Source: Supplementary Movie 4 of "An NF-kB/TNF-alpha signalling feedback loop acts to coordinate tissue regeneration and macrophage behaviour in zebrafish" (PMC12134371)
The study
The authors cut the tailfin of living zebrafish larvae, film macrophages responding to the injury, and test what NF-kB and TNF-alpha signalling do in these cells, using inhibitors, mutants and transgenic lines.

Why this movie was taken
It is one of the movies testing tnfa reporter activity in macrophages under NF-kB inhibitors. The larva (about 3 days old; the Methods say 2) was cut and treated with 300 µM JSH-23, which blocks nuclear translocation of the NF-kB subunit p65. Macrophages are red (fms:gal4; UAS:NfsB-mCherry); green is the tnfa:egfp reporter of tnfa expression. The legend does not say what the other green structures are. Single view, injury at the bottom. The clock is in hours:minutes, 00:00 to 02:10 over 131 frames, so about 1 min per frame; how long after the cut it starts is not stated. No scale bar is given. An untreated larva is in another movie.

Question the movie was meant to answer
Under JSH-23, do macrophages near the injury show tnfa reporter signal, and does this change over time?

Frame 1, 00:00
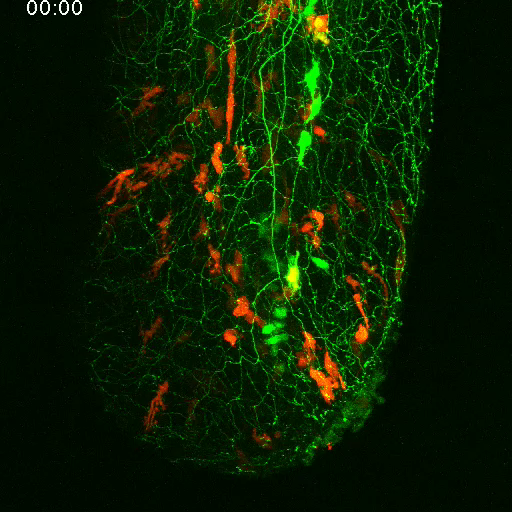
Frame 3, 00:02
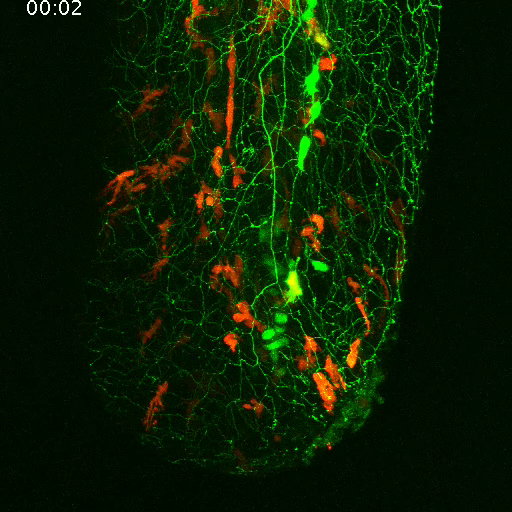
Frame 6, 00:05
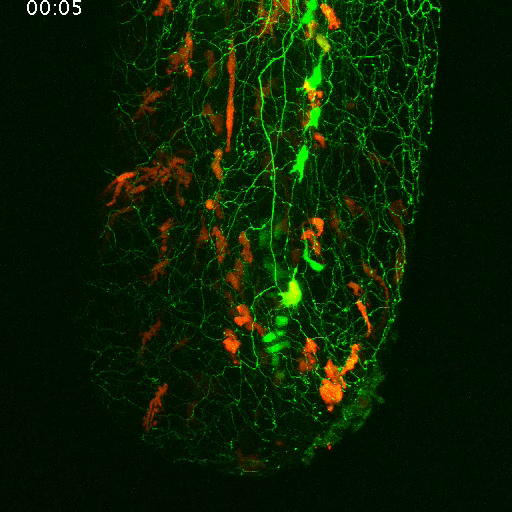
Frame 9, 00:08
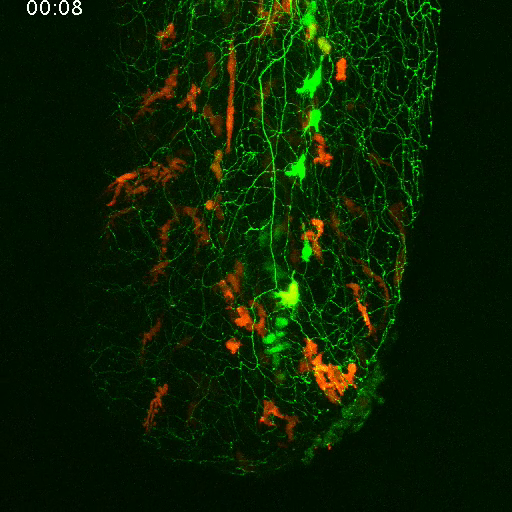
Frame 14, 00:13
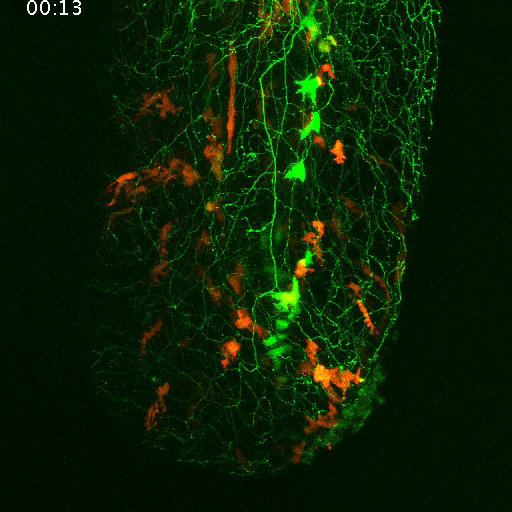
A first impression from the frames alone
The only bright 'tnfa reporter-positive macrophage' behaves like the mCherry-negative midline cells, not like the macrophages. Seen: the distal double-labelled cell reshapes in place and creeps distally over the whole movie, in the same file and at a similarly slow pace as the mCherry-negative cells trunkward of it. mCherry macrophages cross comparable distances in a few minutes. Its mCherry fades and it ends looking like its mCherry-negative neighbours. Inference: the file may be one cell type with variable UAS:mCherry expression. One option is autofluorescent xanthophores, since csf1ra (fms) regulatory DNA also labels that lineage. Another is a slow tnfa-high macrophage state with patchy UAS silencing. If they are pigment cells, the clearest apparent escape from JSH-23 is not a macrophage.

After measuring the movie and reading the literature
One bright double-labelled midline cell of uncertain identity
In one cut and drug-treated fish tail, a single cell carrying both the macrophage dye and a very bright inflammation-reporter signal reshapes and creeps at about the pace of three undyed bright neighbours, roughly five to ten times slower than crawling macrophages, but many dyed macrophages are just as still, so the movie cannot say what the cell is.

No test of cell identity is possible on these files: there is no mpeg1 or pigment marker, bright field, spectrum, or sibling without tnfa:egfp. What follows is about behaviour only, in 1 cell of 1 larva.

The distal cell (D) is truly double-labelled. Its red is 145 at the start against 4-15 in an equally green neighbour, and comes to fit the green outline (0.58 to 0.85 over 30 min). At frame 10, eight other midline green objects have red 1-18 and D has 105. So bleed-through is excluded and a crossing macrophage unlikely.

D behaves broadly like three tracked mCherry-negative midline cells: 0.43 px/min against 0.37-0.50, with shape turnover slowing alike, whereas crawling macrophages do 2.0-4.8 px/min. Several measurements weaken this. The tissue itself moves distally, and after subtraction D travels about 45-60 px, C about 85-90, B about 30-35 and A about 0-27. Most mCherry macrophages are sessile too (median 0.33 px/min, 56 tracks), so being slow does not exclude a macrophage. D's red half-time of 39 min sits beside stationary red regions at 40-118 min, so bleaching or focus is enough. And D is not the only one: a second double-labelled object lies at the trunk end, with dim positive macrophages at the wound.

Other movies help less than I first thought. The untreated larva S2 has a green, mCherry-negative midline file, but the one cell I tracked there is carried by the tissue (59 against 59-61 px, then 40 against 28-43), so it may be something else. S2 macrophages also reach green 207-221, which leaves room for D being a tnfa-high macrophage. No D-like cell was seen in S2 or S3. Fig. 1G, without inhibitor, does show bright midline cells. Plain pigment autofluorescence fits poorly with the narrow green signal and with S1, one larva.

The paper shows the midline cells without comment. Fig. 3G-L appears to be this larva, and its arrowheads mark dim macrophages at the cut, so its claim does not rest on D. Supplementary Fig. 3 shows another reporter. That tnfa reporters label non-macrophages, and that xanthophores autofluoresce in such fins, is in PMC4521581.

Verdict: a fair caution about naming one bright cell, with its identity open: member of the file 45%, sessile macrophage 30%. Low interest. An mpeg1 cross and siblings without tnfa:egfp would settle it.

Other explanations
R1, about 30%: D is a sessile, strongly tnfa-high macrophage. For: real fms mCherry filling the cell; many sessile macrophages; in untreated S2 mCherry macrophages reach green 207-221 (display scaling may differ), so such brightness is possible in macrophages. Against: in this larva no other macrophage at the frames sampled is as green, while mCherry-negative neighbours are. 
R2, about 10%: a midline green cell that took up or lay under a red macrophage. For: red fills only part of D at frames 1-3 (0.58 overlap) and fades fast. Against: red then fits the green outline, 0.85 at frame 31. 
R3, about 15%: autofluorescent xanthophores. For: marked in 3 dpf tnfa-reporter fins (PMC4521581); csf1ra DNA labels xanthophores (PMC10997200). Against: eight mCherry-negative midline objects are about 210-250 green and 1-18 red, a narrow green signal as expected of GFP (general knowledge); no such stellate file in S1, but that is 1 larva with high green background. 
R4, under 5%: red lost by UAS silencing; stationary red regions fade too.

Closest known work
Nearest: PMC4521581 (opened by passages). Same: 3 dpf amputated fins with a tnfa:GFP reporter; legends mark tnfa+ cells that are not macrophages and autofluorescent xanthophores. Differs: another promoter line, mpeg1 label. Left as new: one bright midline cell that is also fms-mCherry-positive. 
PMC6776637 (opened by passages): same TgBAC tnfa:GFP line; notes a neuromast fluorescent in all channels. No midline file in the passages read. 
PMC10997200 (opened by passages): csf1ra:eGFP in migrating xanthophores; pteridine autofluorescence after 40 hpf. No wound or tnfa. 
PMC6413720 (opened by passages): csf1ra mutants lack xanthophores and lose some macrophages. 
PMC5596562 (opened by passages): pigment autofluorescence marked in amputated fins.

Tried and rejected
GFP bleed-through as D's red: rejected. Passing macrophage only: unlikely, red follows the outline for 30 min. Selective mCherry loss: not supported. Slowness as proof of not being a macrophage: rejected, sessile macrophages are as slow. Using S2 as proof of the same cell type: dropped, its tracked cell moves with tissue. My first claim that S2's file moves with the tissue had not been measured; now measured for one cell. Green change in D: not testable. Searches found no open paper showing this Gal4 line in xanthophores.

